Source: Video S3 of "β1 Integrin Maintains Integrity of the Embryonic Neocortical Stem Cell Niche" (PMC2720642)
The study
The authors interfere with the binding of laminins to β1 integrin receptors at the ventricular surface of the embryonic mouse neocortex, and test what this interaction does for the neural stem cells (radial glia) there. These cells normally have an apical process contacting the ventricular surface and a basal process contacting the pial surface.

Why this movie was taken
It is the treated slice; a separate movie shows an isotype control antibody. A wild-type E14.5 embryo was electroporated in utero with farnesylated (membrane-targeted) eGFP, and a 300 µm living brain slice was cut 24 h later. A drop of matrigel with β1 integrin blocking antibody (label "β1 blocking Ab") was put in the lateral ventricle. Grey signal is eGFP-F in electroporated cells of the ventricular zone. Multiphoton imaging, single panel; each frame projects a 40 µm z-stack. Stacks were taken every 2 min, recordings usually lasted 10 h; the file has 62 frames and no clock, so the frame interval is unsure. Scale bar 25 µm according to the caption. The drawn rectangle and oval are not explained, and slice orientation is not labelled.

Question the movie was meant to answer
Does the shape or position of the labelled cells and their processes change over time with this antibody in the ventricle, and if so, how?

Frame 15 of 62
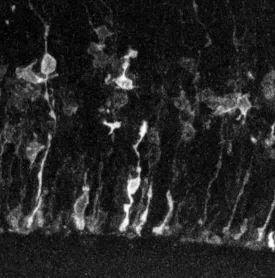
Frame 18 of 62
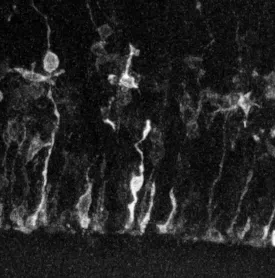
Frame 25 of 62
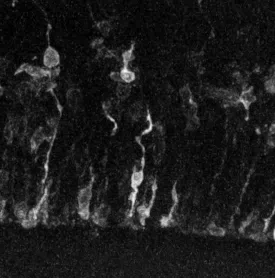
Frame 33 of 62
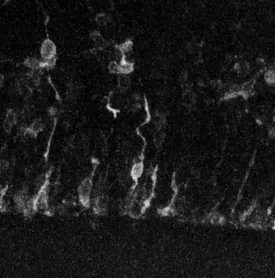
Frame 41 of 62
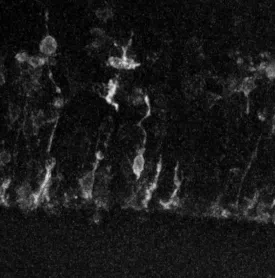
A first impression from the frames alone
Alternate-frame flicker has opposite parity in different structures, as if successive stacks sample slightly different depths. Frames and notes: the oval apical process is longer in odd frames (21, 23, 25, 27, 29) and weaker in even ones (20, 22, 24, 28, 30). The deep branched tip is larger in even frames (28, 32, 34) and thinner in odd ones (27, 33, 35). The bright bar is present at 34 but absent at 33 and 35. Inference: the oval process may lie near one face of the 40 µm volume, with the deep body and bar near the opposite face. Slow drift in the same axis would make the oval process fade while the deep body brightens, which is what the movie shows. This is a specific alternative to the main reading, beyond general dimming.

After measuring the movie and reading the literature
One cell's process flickers, probably with imaging depth
In one brain-slice movie, the foot process of one stem cell shortens and returns on alternate frames while a cell elsewhere flickers the opposite way in step with a small jitter of the whole field, so part of this cell's apparent retraction is probably the microscope sampling different depths.

The deciding test, the depth of each structure in the raw stacks, cannot be run: the file holds only projections. What follows concerns one oval cell in one movie.

Radial glia hold the ventricle by an apical process, and this cell's loss of its process is the paper's marked live example of detachment after β1 integrin blockade. Its bright length does not fall steadily. It is shorter in even frames in 12 of 12 frames from 20 to 31, by about 11 pixels. Around frame 24 it goes from 43 to 22 and back to 38, against a total loss of about 31. A branched body near the top does the opposite, brighter in even frames in 21 of 21 frames from 21 to 41. One faint cell group flickers with the process and then vanishes. Overlays show differences in shape.

The field also jitters by about a pixel. Registered on raw frames in two regions without the branched body, the jitter follows that body in every window (r -0.81 to -0.96) and, in frames 20-31, the process length (r 0.89). Background noise has no parity. A change of sampled position is therefore well supported; that it includes depth is inferred, because a one-pixel lateral shift cannot hide 15-20 pixels. Tissue flexing would look the same.

Several measurements count against a wider claim. Only 1 of 9 process boxes has this opposite parity, and the cell's own soma goes with the other group. The alternation is absent at a low threshold and not significant in a fixed-box measure over frames 20-42. In frames 47-60 process length follows the body instead of opposing it (r 0.47, p=0.09). The proposed slow drift is weaker still: parity predicts later brightening or fading significantly in 1 of 4 windows, though all four signs fit, and in 0 of 3 control windows. Parity reverses near frames 20 and 46, so strict odd/even sampling is wrong. The bar is a weak witness before frame 51.

The process does not return after about frame 32, so real retraction may accompany clipping. The two cannot be divided here, and bending of the basal process is not explained.

The control movie lacks the alternation. The paper's passages found by search mention no drift correction, and Figure 5C shows stills too far apart to reveal it. Fixed-tissue counts (Figure 4, Figure S5) stand apart from this. Periodic stage jitter and z-motion artefacts are known. I class this as an ordinary imaging artefact and a caution for one example.

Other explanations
(a) Real retraction alone, about 10%: explains the permanent loss and the soma staying in view; does not explain 12/12 alternate-frame changes tied to field jitter and another cell. (b) Real retraction plus depth clipping, about 50%, a form of the best explanation: fits the loss in both parities after frame 32; the shares cannot be separated here. (c) Gain, laser or bleaching flicker, about 3%: mean brightness does alternate and most structures share the even-bright sign, but common gain gives no opposite sign, new shape or lateral jitter. (d) Codec or repeated frames, about 2%: background fine noise has no parity (-0.028, -0.004, -0.001). (e) Lateral jitter only, or slice tilt/flexing moving tissue in and out without a microscope depth error, about 10%: jitter of about 0.5-1 px was registered out and cannot itself hide 15-20 px, but tissue flexing and stage error look alike in a projection. (f) Fast cell movement, about 3%: the body does change shape, but a shared two-frame rhythm with the field is unexpected.

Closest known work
Nearest: PMC11355451 (opened): relocating the stage between samples gives periodic frame-to-frame jitter. Same kind of positional artefact; differs in being lateral, bright-field and refocused in z. PMC7318612 (opened): z-motion in multiphoton imaging changes brightness of small structures and can mimic biology; differs in single-plane imaging of awake mice. PMC2720642 (source, opened): same movie, reports detachment, no flicker. PMC7892903 (opened): review of delamination; the passage read does not treat the artefact. PMC5943362 (abstract only): focus control. Left as new: only that this known kind of artefact probably affects one cell in this published movie.

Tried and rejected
Fixed odd/even toggle: parity reverses near frames 20 and 46. Codec or noise: no parity in background. Registration driven by the body: jitter persists on raw frames in regions without it. Parity predicting slow change as a general rule: significant in 1 of 4 windows, 0 of 3 in control. Opposite parity as a common property of processes: 1 of 9 boxes. Opposite parity throughout the movie: fails in 47-60. Shared cycle with control: weak r=0.28, p=0.037, frequencies differ. Fixed-box brightness of the process over 20-42: not significant. Low threshold 45: alternation absent, perhaps from haze or a second faint process in the same corridor, not tested. Scale bar was not found by script, so lengths stay in pixels.

